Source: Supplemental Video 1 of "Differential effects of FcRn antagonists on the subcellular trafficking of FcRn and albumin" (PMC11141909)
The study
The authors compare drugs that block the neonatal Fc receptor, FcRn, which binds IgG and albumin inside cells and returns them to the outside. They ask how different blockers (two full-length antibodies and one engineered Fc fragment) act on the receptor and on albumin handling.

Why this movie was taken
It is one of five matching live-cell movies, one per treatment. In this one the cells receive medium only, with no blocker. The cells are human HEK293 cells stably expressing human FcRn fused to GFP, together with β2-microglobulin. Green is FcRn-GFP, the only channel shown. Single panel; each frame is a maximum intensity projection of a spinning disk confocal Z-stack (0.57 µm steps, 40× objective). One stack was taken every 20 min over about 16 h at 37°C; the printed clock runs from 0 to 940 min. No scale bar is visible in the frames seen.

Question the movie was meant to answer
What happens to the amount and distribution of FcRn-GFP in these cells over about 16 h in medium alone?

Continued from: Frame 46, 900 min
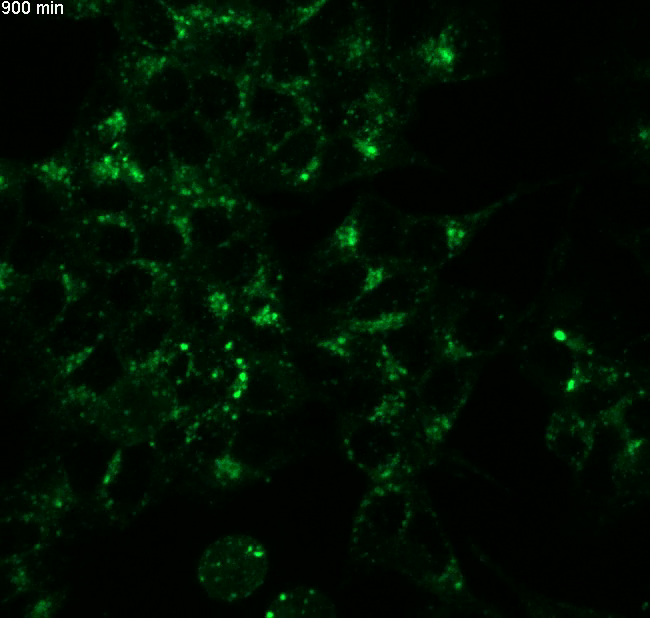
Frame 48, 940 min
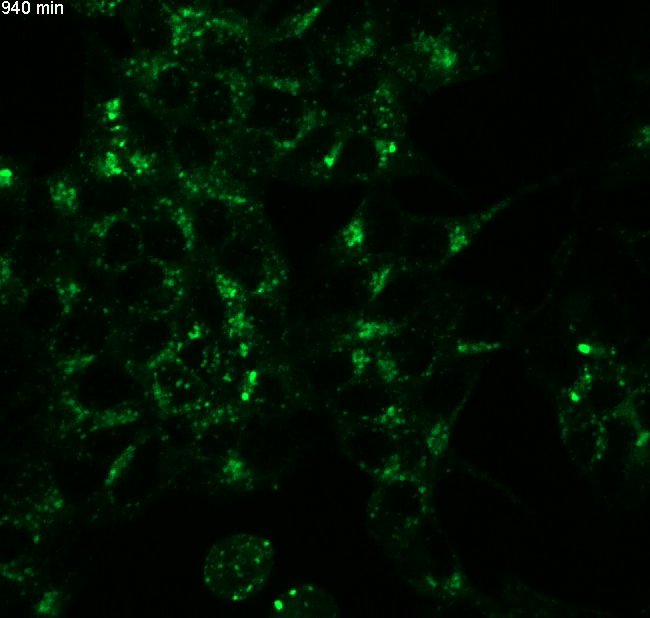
The lower-left cell that was hazy at 900 min divides and rebuilds its FcRn-GFP stores quickly: it is two adjoining rounded bodies with puncta by 920 min, and these gather into strips and arcs around dark, probable nuclei by 940 min. Two daughters this distinct support mitotic exit. The two stores I assigned to daughters of the upper cell converge by 920 min and then line up almost end to end; sister cells may lie this close, but without cell outlines the assignment remains uncertain. To the right, a flat cell narrows its loose store into a thin strip along the probable nucleus.

Both lower-edge spheres stay round and undivided. The larger has now been spherical for about 100 min with distinct puncta, making arrest, detachment or stress more plausible than ordinary mitosis.

By the end, most cells still hold FcRn-GFP in perinuclear endosomal stores, and the field's total signal is within a few percent of the start, with no surface build-up over 940 min. Synthesis probably offsets degradation and dilution by growth and division, but the movie measures neither turnover nor receptor per cell.

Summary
These HEK293 cells keep FcRn-GFP mainly in vesicles gathered beside the nucleus, either pericentriolar recycling endosomes or early endosomes clustered there. In other work, FcRn cycles between endosomes and the surface, carrying IgG and albumin away from lysosomes.

At 0 min most cells hold one compact cluster with sparse peripheral puncta. In the first 20 min the brightest area halves while total signal holds, so the clusters loosen. Until about 320 min the stores loosen, regather and bend into crescents and strips as cells and probable nuclei move. They sometimes lead a migrating cell, but predict its direction only weakly.

Individual cells also round up, scatter their stores into haze or fine puncta, often around a dark bar that is probably the metaphase plate, and regather them, often as two adjoining bodies. The first such cell is at the right edge at 100-140 min; at least ten follow between about 360 and 940 min, including several upper-left neighbours dividing almost together at 440-540 min. By 940 min cells are packed more tightly in the left-hand patch, and most again have perinuclear stores, some more fragmented or strip-like than at the start.

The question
In medium alone, the cells retain FcRn-GFP. Total field signal dips by about 15% by 360 min and returns to within a few percent of the start by 940 min, with no sustained surface build-up. In the matching HL161BK movie the same measure falls by about 80% within 480 min, so a loss of that kind would have been seen. The Fc-IgG1-WT movie behaves like this one. Distribution stays mainly perinuclear and vesicular but is continually reshaped; division interrupts it temporarily. The frames at 0, 240 and 940 min show the persistence, while 540 and 700 min show dispersed stores alongside intact ones.

The movie answers the distribution part clearly and the amount part only partly. Signal per cell was not measured, cells divide and leave the field, and rounding alters projected brightness. Steady signal cannot separate slow turnover from faster synthesis balanced by degradation.

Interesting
1. Dividing cells scatter and rapidly regather their FcRn stores (540-600, 640-660, 700-780 min). In other cells, membrane recycling drops from prophase to metaphase and restarts in anaphase (PMC2198941), and the recycling-endosome protein FIP3 goes from diffuse to centrosomal (PMC3310825). FcRn recycling probably pauses too, and existing vesicles are shared between daughters. I am confident of the dispersal, less of the pause. Test with a DNA dye, a Rab11 marker and labelled-albumin recycling, imaged every minute.

2. Very bright, compact bodies become scarce from 80 to about 520 min and then increase: saturated area is under about 20 pixels until 540 min but about 60-160 from 680 min on. The Fc-IgG1-WT movie shows the same rise, so it needs no blocker. These could be fused endosomes, lysosome-bound receptor, overexpression aggregates or an effect of crowding. Test with LAMP1 and EEA1 markers and photobleaching.

3. Two lower-edge spheres keep distinct puncta without dividing by 940 min, the larger for about 100 min and with no dark bar. Mitotic arrest, detachment or early death could explain this; I cannot choose. Test with DNA and viability dyes, longer imaging and lower light dose, to check for phototoxicity.

